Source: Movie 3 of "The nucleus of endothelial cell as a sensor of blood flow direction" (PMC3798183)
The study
The authors grow human umbilical vein endothelial cells (HUVECs) on fibronectin-coated glass in microfluidic chambers, apply controlled shear flow, and ask how the cells set their polarity relative to the flow. Polarity is scored from the position of the nucleus relative to the microtubule organizing center (MTOC).

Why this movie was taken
It is part of a test of the role of the actin cytoskeleton. In these experiments scratch-wounded HUVEC monolayers are kept under continuous flow (shear stress 7.2 dyn/cm²) and given 1 µM latrunculin A, which depolymerizes F-actin, for 15 min, without changing the shear. Green is the microtubule/MTOC signal (GFP–α-tubulin in the matching figure; the MTOC is its brightest spot); grey is brightfield. Flow runs from top to bottom. One frame every 5 min, 19 frames, about 90 min in all; no clock or scale bar is visible. The frame at which the drug is added or removed, and the cell's position relative to the wound, are not stated for this file.

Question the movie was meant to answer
Does transient loss of F-actin affect the relative positions of the nucleus and MTOC in a cell under flow, and if so, how?

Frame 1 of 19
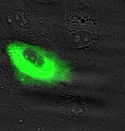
This is an endothelial monolayer in which one HUVEC carries GFP–α-tubulin among unlabelled neighbours, recognisable by their nuclei and nucleoli. Microtubules radiate from the MTOC, usually close to the nucleus. In other adherent cells, actin cables, the cortex and LINC-complex links anchor and move the nucleus, while dynein and microtubules help centre the MTOC. Shear drags on the apical surface, most strongly where the nucleus raises the cell, and that force is normally borne by the cytoskeleton and adhesions. Latrunculin A sequesters actin monomers, so filaments disassemble. The experiment asks whether removing actin support for a short time, at constant shear, lets the nucleus and MTOC shift relative to each other.

At this starting point the labelled cell is spread and elongated obliquely to the flow. Its nucleus excludes tubulin, so it appears as a dark oval with about three nucleoli, and it lies toward the upstream side. The densest tubulin curves around its downstream flank and one end, thinning toward the lamella. The MTOC is probably within this dense region, which would make the nucleus upstream of it, but signal saturation hides a distinct focus. F-actin is unlabelled, and one frame cannot establish whether the drug is already acting.

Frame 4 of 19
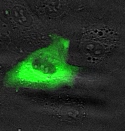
The labelled HUVEC is remodelling its edge and shifting its cell body, which suggests its actin machinery still works. One flank's upstream corner withdraws while the downstream corner on the same flank spreads into a point. From the third frame it also pushes a new lobe upstream, which widens into a fan within about 5 min. Broad protrusions like this normally need actin polymerization, and no drug label is shown so far, so latrunculin is probably not yet acting, though microtubule-supported extension cannot be excluded. The tubulin-rich patch at the lobe's tip is more likely a thick or folded edge than the MTOC.

The nucleus moves downstream and sideways, and its long axis turns more nearly across the flow. Neighbours move in different directions, so stage drift alone cannot explain this. The nucleus comes closer to the downstream margin, which hardly advances, and the dense tubulin between them flattens. That tubulin still lies downstream of the nucleus, so the likely nucleus-upstream polarity holds, although saturation still hides the MTOC. Flow drag and active migration could both contribute to the nuclear shift.

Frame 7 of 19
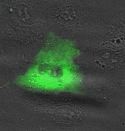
The HUVEC is still extending and retracting in a coordinated way, so its actin system probably remains functional. The narrow upstream lobe spreads into a broad, thin lamella, while the trailing lateral corner withdraws and the opposite downstream corner sends out a fresh point. The tubulin-rich patch at the lobe's tip disperses as the lobe flattens, supporting a thick or folded edge rather than an MTOC.

The nucleus drifts farther downstream and sideways, but the cell body and dense tubulin travel with it. Upstream neighbours shift the same way while the downstream neighbour barely moves, so collective monolayer movement may contribute. The nucleus also becomes indented on its upstream side, with tubulin signal crossing its middle; microtubules pressing on or passing over it could explain this, though a fold cannot be excluded.

The densest tubulin stays downstream of the nucleus, so there is no sign of polarity reversal. The weaker tubulin contrast in the last frame accompanies a brighter background and does not show microtubule loss.

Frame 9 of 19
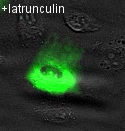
Latrunculin is now present, and the HUVEC loses its spread, tensioned form within about 5 to 10 min, as expected if its F-actin is collapsing. The drug label first appears in frame 8, so the earlier remodelling preceded treatment. In that frame the cell is still broad, with its downstream points shortening. By frame 9 its body has drawn into a compact lens and the upstream lamella has thinned into faint, ragged streaks, probably microtubules in cytoplasm left attached as the sheet collapses. The unlabelled neighbours respond too: one upstream cell contracts to a sharp-edged spindle and another becomes granular, as expected if their actin is also failing. The spindle-shaped cell slides sideways more than downstream and was already drifting sideways before the drug, so its movement is not clear evidence of weakened anchorage under shear.

The nucleus becomes smaller in outline and bean-shaped but hardly moves, and dense tubulin still lies mainly downstream of it, so polarity has not visibly reversed. The stronger tubulin signal probably reflects cell thickening, though display contrast also changed; the MTOC remains hidden by saturation.

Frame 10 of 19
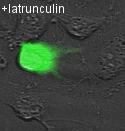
Loss of F-actin now takes the HUVEC from a flattened lens to a compact, rounded body within about 5 min. Its lamella is gone, leaving two thin tubulin-containing tails, probably retraction fibres still stuck to the substrate or to neighbours. The microtubules have therefore not been lost along with the cell's spread shape. Neighbouring cells also draw in around their nuclei, with concave edges, and fine strands span the gaps opening between them.

The labelled body ends up upstream and to one side, against the upstream neighbour. Shear alone would not push it against the flow, so recoil toward surviving attachments, driven by residual actomyosin tension, is more likely. This weakens my earlier emphasis on drag. The downstream neighbour shifts sideways too while others move little, so a field shift cannot account for everything.

Bright tubulin now covers the nucleus, probably because the cell has thickened, so nucleus–MTOC polarity is unreadable here. The bright downstream rim is probably edge refraction, not the MTOC.

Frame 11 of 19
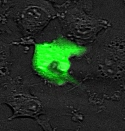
The HUVEC is beginning to re-spread as latrunculin washes out. The drug label has gone after three frames, matching the 15 min pulse. In HeLa cells, actin filaments regrow within minutes of latrunculin A washout (PMC5070803), so a similar recovery is probable here. Within about 5 min the rounded body flattens and slides sideways by about half its width, toward the flank where its tails were. It sends thin, tubulin-containing sheets along those paths, suggesting it pulls on surviving attachments; sideways movement across the flow is not what shear alone would give. A rounded bulge on its flank may be a bleb over a still-weak cortex. Upstream and downstream neighbours also flatten, their nuclei and nucleoli clearer, so recovery is not confined to the labelled cell, though the downstream one keeps sharply concave edges.

As the cell thins, a small tubulin-poor area with a bright spot, probably part of the nucleus with a nucleolus, reappears near the downstream side. Most dense tubulin now lies upstream of it, the reverse of before the drug. This is the first hint that the nucleus and MTOC have exchanged their order along the flow, but overlying tubulin and saturation still hide the nuclear outline and the MTOC.

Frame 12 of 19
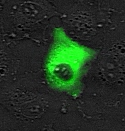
The HUVEC has largely rebuilt its spread form, covering about as much area as before the drug, so its actin system is probably working again about 5 to 10 min after washout. The body has slid farther toward the flank where its tails were. The rounded flank bulge is gone, as expected if the cortex has regained tension or the bulge was absorbed into the spreading cell. A new tapered sheet reaches upstream between the neighbours, against the flow, so adhesive spreading rather than drag drives it. The neighbours also flatten, and the downstream one loses its concave, contracted edges.

The nucleus is now exposed as a clear oval with about three nucleoli, near the downstream end. The densest tubulin lies upstream and to one side, with only a thinner rim downstream. This strengthens the hint of reversed polarity: the nucleus is now probably downstream of the MTOC, although saturation still hides the focus. Along the flow, the nucleus sits close to its level before rounding, whereas the dense tubulin lies about one nuclear length farther upstream. The net change is therefore mostly tubulin-rich cytoplasm moving upstream past the nucleus. Shear may have held or pushed back a nucleus freed from actin anchorage while the cell recoiled, but turning of the rounded cell or uneven re-spreading could give the same order, since the switch itself was hidden.

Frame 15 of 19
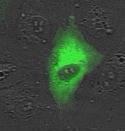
The HUVEC keeps its reversed polarity as it re-spreads, so the new order outlasts the drug. About 20 min after washout was first visible, the nucleus is still downstream of the densest tubulin. That mass, at first also offset to one side, gradually narrows and lines up as a compact cap against the nucleus's upstream face, probably holding the MTOC, though saturation still hides the focus. A broad lamella grows downstream step by step, leaving the nucleus nearer mid-cell. Its earlier position at the downstream end was therefore partly incomplete spreading, but the order of nucleus and tubulin holds anyway, so uneven re-spreading alone is a weaker explanation.

The nucleus lengthens across the flow, most sharply in the first 5 min, then tilts slightly while staying against the cap. Renewed tension and flattening could shape it this way. By the last frame the upstream sheet ends in a thin, beaded process, either a retraction fibre or a new extension. Upstream and downstream neighbours shift in opposite lateral directions, consistent with active monolayer movement.

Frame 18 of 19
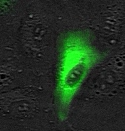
The HUVEC keeps its reversed polarity about 35 min after washout was first visible, while its body and nucleus elongate. The nucleus turns by nearly 30 degrees, from nearly across the flow to a steep oblique angle, mostly in the first 10 min, and narrows alongside the slanting lateral edge. Reassembled actin cables probably squeeze and align it as the cell narrows, although microtubule motors could also turn it.

The thin upstream process is gone within 5 min, favouring a retraction fibre, and the upstream margin becomes broad and withdraws downstream. The downstream lamella extends early, then tapers into a tail. Both upstream neighbours also move downstream, so monolayer crowding or traction may help reshape the cell.

The densest tubulin stretches along the turning nucleus's upstream-lateral flank but stays mainly upstream, so rotation has not undone the new order. Saturation still hides the MTOC.

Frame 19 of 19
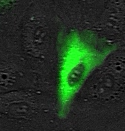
The HUVEC still holds its reversed polarity about 40 min after washout was first visible, while its edge, probably driven by rebuilt actin, keeps remodelling. Its upstream-lateral corner pushes out against the flow, thin sheets spread between the upstream points, and a faint process reaches farther upstream. The upstream withdrawal I described earlier was therefore not sustained. The lateral edge between this corner and the tail becomes long and smoothly concave, as expected if a contractile actin cable spans two adhesions, though F-actin is unlabelled.

The nucleus hardly moves and turns only slightly more toward the flow axis, with the densest tubulin still along its upstream-lateral flank. Protrusion is thus not resetting polarity.

Across the movie, the nucleus goes from probably upstream to probably downstream of the MTOC after brief F-actin loss. Much of the switch comes from tubulin-rich cytoplasm shifting upstream while the nucleus ends near its old level along the flow. Shear on a poorly anchored nucleus may have made it lag or pushed it back, but turning during rounding is an equally open route, and rebuilt actin probably stabilised the result. This is one cell, and its MTOC stayed hidden by saturation.

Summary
An endothelial cell positions its nucleus and MTOC through actin, microtubules and adhesions, while shear pushes on its raised cell body. From 0 to 30 min, one GFP–α-tubulin HUVEC remodels its edge and extends a lamella upstream. Its nucleus moves downstream together with the cell body, but the densest tubulin, probably containing the MTOC, stays about half a nuclear length downstream of it. The drug label is present at 35–45 min. The cell loses its lamella and rounds up by 45 min, halving its spread area and recoiling upstream and sideways from tubulin-containing tails; its neighbours contract too, as expected if F-actin is lost. At 50 min, with the label gone, it re-spreads and slides back toward those tails, and by 55 min it covers its former area, so recovery is fast. The nucleus is then clear again and lies downstream of the densest tubulin. By 70 min that tubulin forms a cap on the nucleus's upstream face. From 70 to 90 min the cell elongates and the nucleus turns toward the flow axis, yet the new order holds, probably stabilised by rebuilt actin.

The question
The movie answers partly. Transient latrunculin is followed by a reversal: the nucleus goes from probably upstream of the MTOC (frames 1–9) to probably downstream of it (hinted in frame 11, clearer from 12), and stays there through frame 19, about 40 min after washout was first visible. How it happens is less clear, because tubulin hides the nucleus in frame 10. Along the flow, the nucleus reappears near its old level while the dense tubulin lies about one nuclear length farther upstream, so the net change is mostly cytoplasm passing the nucleus. Shear may have made a poorly anchored nucleus lag or pushed it back. Turning during rounding is also plausible: in the paper's companion blebbistatin movie, a cell under the same shear rounds up and its nucleus visibly passes around one side of the tubulin mass, from upstream to downstream, over about an hour. The MTOC is inferred from saturated signal, F-actin is unlabelled, and this is one cell without no-flow or vehicle controls. Flow dependence is therefore untested here.

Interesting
1. The rounding cell ends up upstream (frame 10), against the flow, then slides back toward its tails. Residual actomyosin tension may pull it toward surviving attachments. The movement is clear, though its cause is uncertain. The companion blebbistatin-treated cell rounds without an upstream jump, which fits a need for myosin but is a single cell given a different drug. Blebbistatin with latrunculin, plus labelled adhesions and junctions, would test this.

2. The nucleus turns from nearly across the flow to a steep oblique angle (frames 15–19) without restoring the original order. Nuclear orientation and nucleus–MTOC order may thus be controlled separately, perhaps by lateral actin cables and by microtubules. I am fairly sure of the turn but not of the mechanism. Imaging F-actin and a centrosome marker while disrupting LINC complexes or dynein would test it.

3. Before the drug, the nucleus becomes indented upstream, with tubulin signal crossing it (frame 7). Microtubules may press on it, or the signal may simply lie above a nuclear fold. My confidence is low. Confocal z-stacks with a lamin marker, followed by brief nocodazole, would distinguish these, since release of the dent would support microtubule pressure.

